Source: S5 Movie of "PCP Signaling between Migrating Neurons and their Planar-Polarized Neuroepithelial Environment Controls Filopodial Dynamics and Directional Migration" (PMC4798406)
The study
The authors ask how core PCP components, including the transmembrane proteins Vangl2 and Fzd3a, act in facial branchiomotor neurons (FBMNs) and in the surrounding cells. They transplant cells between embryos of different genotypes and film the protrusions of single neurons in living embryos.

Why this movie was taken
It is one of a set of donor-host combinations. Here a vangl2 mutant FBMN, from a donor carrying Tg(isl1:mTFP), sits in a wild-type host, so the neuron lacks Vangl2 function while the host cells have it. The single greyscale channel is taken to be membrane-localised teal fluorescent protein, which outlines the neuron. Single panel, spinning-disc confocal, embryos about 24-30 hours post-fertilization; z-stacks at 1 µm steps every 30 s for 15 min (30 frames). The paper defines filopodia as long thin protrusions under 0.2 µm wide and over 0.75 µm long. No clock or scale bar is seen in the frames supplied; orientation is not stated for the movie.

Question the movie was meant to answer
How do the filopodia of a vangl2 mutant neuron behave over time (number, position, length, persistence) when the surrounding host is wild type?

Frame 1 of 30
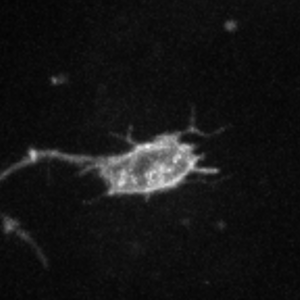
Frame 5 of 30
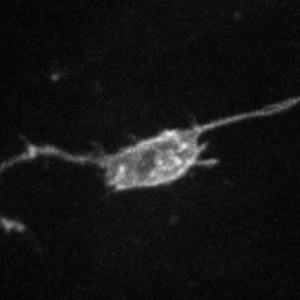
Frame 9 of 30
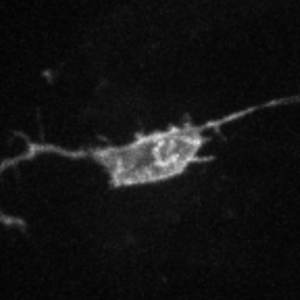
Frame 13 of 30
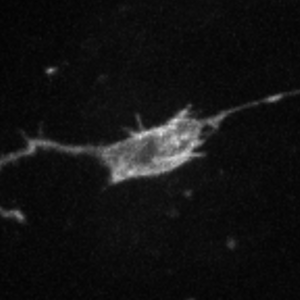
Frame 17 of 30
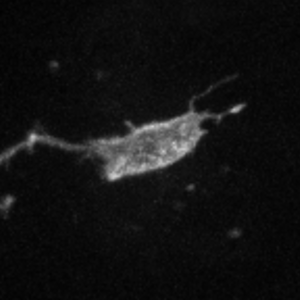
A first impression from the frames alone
The neuron is protrusive on one flank and nearly silent on the other. Flank, shoulder and axon-base filopodia all arise from the same side. The opposite flank stays a smooth, continuous edge, with only brief short spikes (about frames 1 and 24). The notes describe a leading-end bias but not this second, crosswise asymmetry, which persists for 14.5 min without Vangl2 function in the neuron. By inference, the quiet flank may lie against a host surface that suppresses protrusion or holds it by adhesion, or an internal crosswise polarity may remain without Vangl2.

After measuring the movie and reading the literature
Mutant neuron keeps filopodia mainly on one flank
In one filmed zebrafish neuron lacking Vangl2, the flank facing the head kept a filopodium at one spot in all 30 frames while the middle of the flank facing the tail made only a few one-frame spikes, but this is one cell with two or three lasting sites, and none of the three other movies fit to compare shows the same pattern.

What could not be tested comes first: which cells touch each flank in depth, whether rotated stacks reveal hidden filopodia, and whether the other 7 vangl2 mutant neurons in wild-type hosts behave alike. Everything here concerns one cell, and no cause is shown.

The neuron is an elongated soma with its axon leaving at the left. Fig 6B shows the same cell with anterior up and medial right, so the busy flank is anterior and the quiet one posterior.

The asymmetry is real. Just outside the central part of each flank, bright pixels occupy 14.5% of the anterior side and 1.4% of the posterior, in 30 of 30 against 5 of 30 frames. The measure picks up brief posterior spikes, and background beside the flanks is almost equal. At lower cuts the contrast weakens (19 of 30 posterior frames at 20 levels) and vanishes at 15, where haze dominates.

'One flank protrusive, one silent' says too much. Straightened strips show that the anterior signal is essentially a single base site, occupied in every frame, plus a brief second filopodium and the medial shoulder. The stretch between is as bare as the posterior flank. The posterior side has filopodia at both corners, and S7B Fig, probably this cell, shows fine ones there too. Events number 4 anterior and 5 posterior; all 5 posterior ones last one frame, while two anterior ones last 10 and 20. The difference lies in persistence.

None of the three usable other movies repeats it: wild type in wild type is active posteriorly, the fzd3a mutant neuron is spiky all round, and vangl2 mutants in a mutant host have filopodia on both sides. Two further movies show touching cells. The paper pools seven neurons in vangl2 mutants and finds 29 filopodia anterior and 32 posterior. That argues against a fixed residual polarity, though not against each cell having its own.

The simplest account, about 55%, is that long filopodial life, which the paper attributes to loss of Vangl2 (432 s against 224.5 s), preserves an accidental or shape-dependent placement of a few sites.

The best rival, about 25%, is local contact. Donor-derived cells lie below the quiet flank in S7B, so it may face mutant tissue rather than wild-type host as the first reader assumed. Yet mutant neurons in mutant hosts keep stable filopodia. Mapping filopodial lifetime against donor and host contacts in two-colour stacks would decide. Five searches found no report of within-cell flank sidedness in these neurons, but a single cell makes this an ordinary result.

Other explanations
1. Local contact: the quiet flank abuts something that blocks or shortens filopodia. For: S7B Fig, probably this same cell by shape (my inference; not registered), shows donor-derived cells just below the quiet flank. These would be vangl2 mutant donor cells, not host. A vangl2 mutant environment shortens wild-type filopodia (143 s), which fits one-frame spikes. Against: vangl2 mutant neurons in a mutant host keep long lifetimes (537 s); depth of the neighbours is unknown; a dim donor cell also lies above; S7B shows fine protrusions on that same edge. About 25%.
2. Internal crosswise polarity left without Vangl2. For: sidedness persists in this cell. Against: no common side in pooled mutant angles (29 vs 32), and the one other vangl2 mutant movie shows both sides; a different side in each cell is not excluded. About 6%.
3. Projection: lower-flank filopodia hidden above or below the soma or outside the stack. For: only a projection is supplied. Against: those reaching past the outline would show, and corner ones do. About 8%.
4. Wild-type-like polarity toward migration. Against: migrating WT filopodia are 44/52 posterior; the busy flank here is anterior by Fig 6B. About 4%. Noise or display artefact: about 2%.

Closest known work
Nearest: PMC4798406 (opened; source), same kind of neurons, a base-angle measure and long-lived vangl2 mutant filopodia, pooled angles even. What is left as new: only the sidedness and persistence difference within this one cell, and the donor cells next to its quiet flank. PMC2857861 (opened by keyword only): FBMN centrosomes are medial at first and reorient, with a speed-up, on contact with the basement membrane, so local surfaces alter FBMN polarity; no match for filopodia or protrusion. PMC5055392 (opened by keyword only): abstract says Cadherin-2 adhesion between neurons is needed for FBMN collective migration; keyword search gave only a reference. PMC7862658 (abstract only): filopodia-based contact control in myotubes, a different cell type.

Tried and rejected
Peak counting at 15 grey levels gave no difference (1.4 vs 1.27 peaks per frame); higher cuts and straightened strips show the asymmetry, so its size depends on the cut. The all-round angular measure does not compare fairly between movies: in the noisy fzd3a movie nearly every angle passes, and in S3 and S7 the outline includes axons or a touching cell, so those were judged by eye. Clipping and unequal background do not explain the asymmetry. No physical lengths given: no scale bar in the movie. S7B could not be registered to the movie.

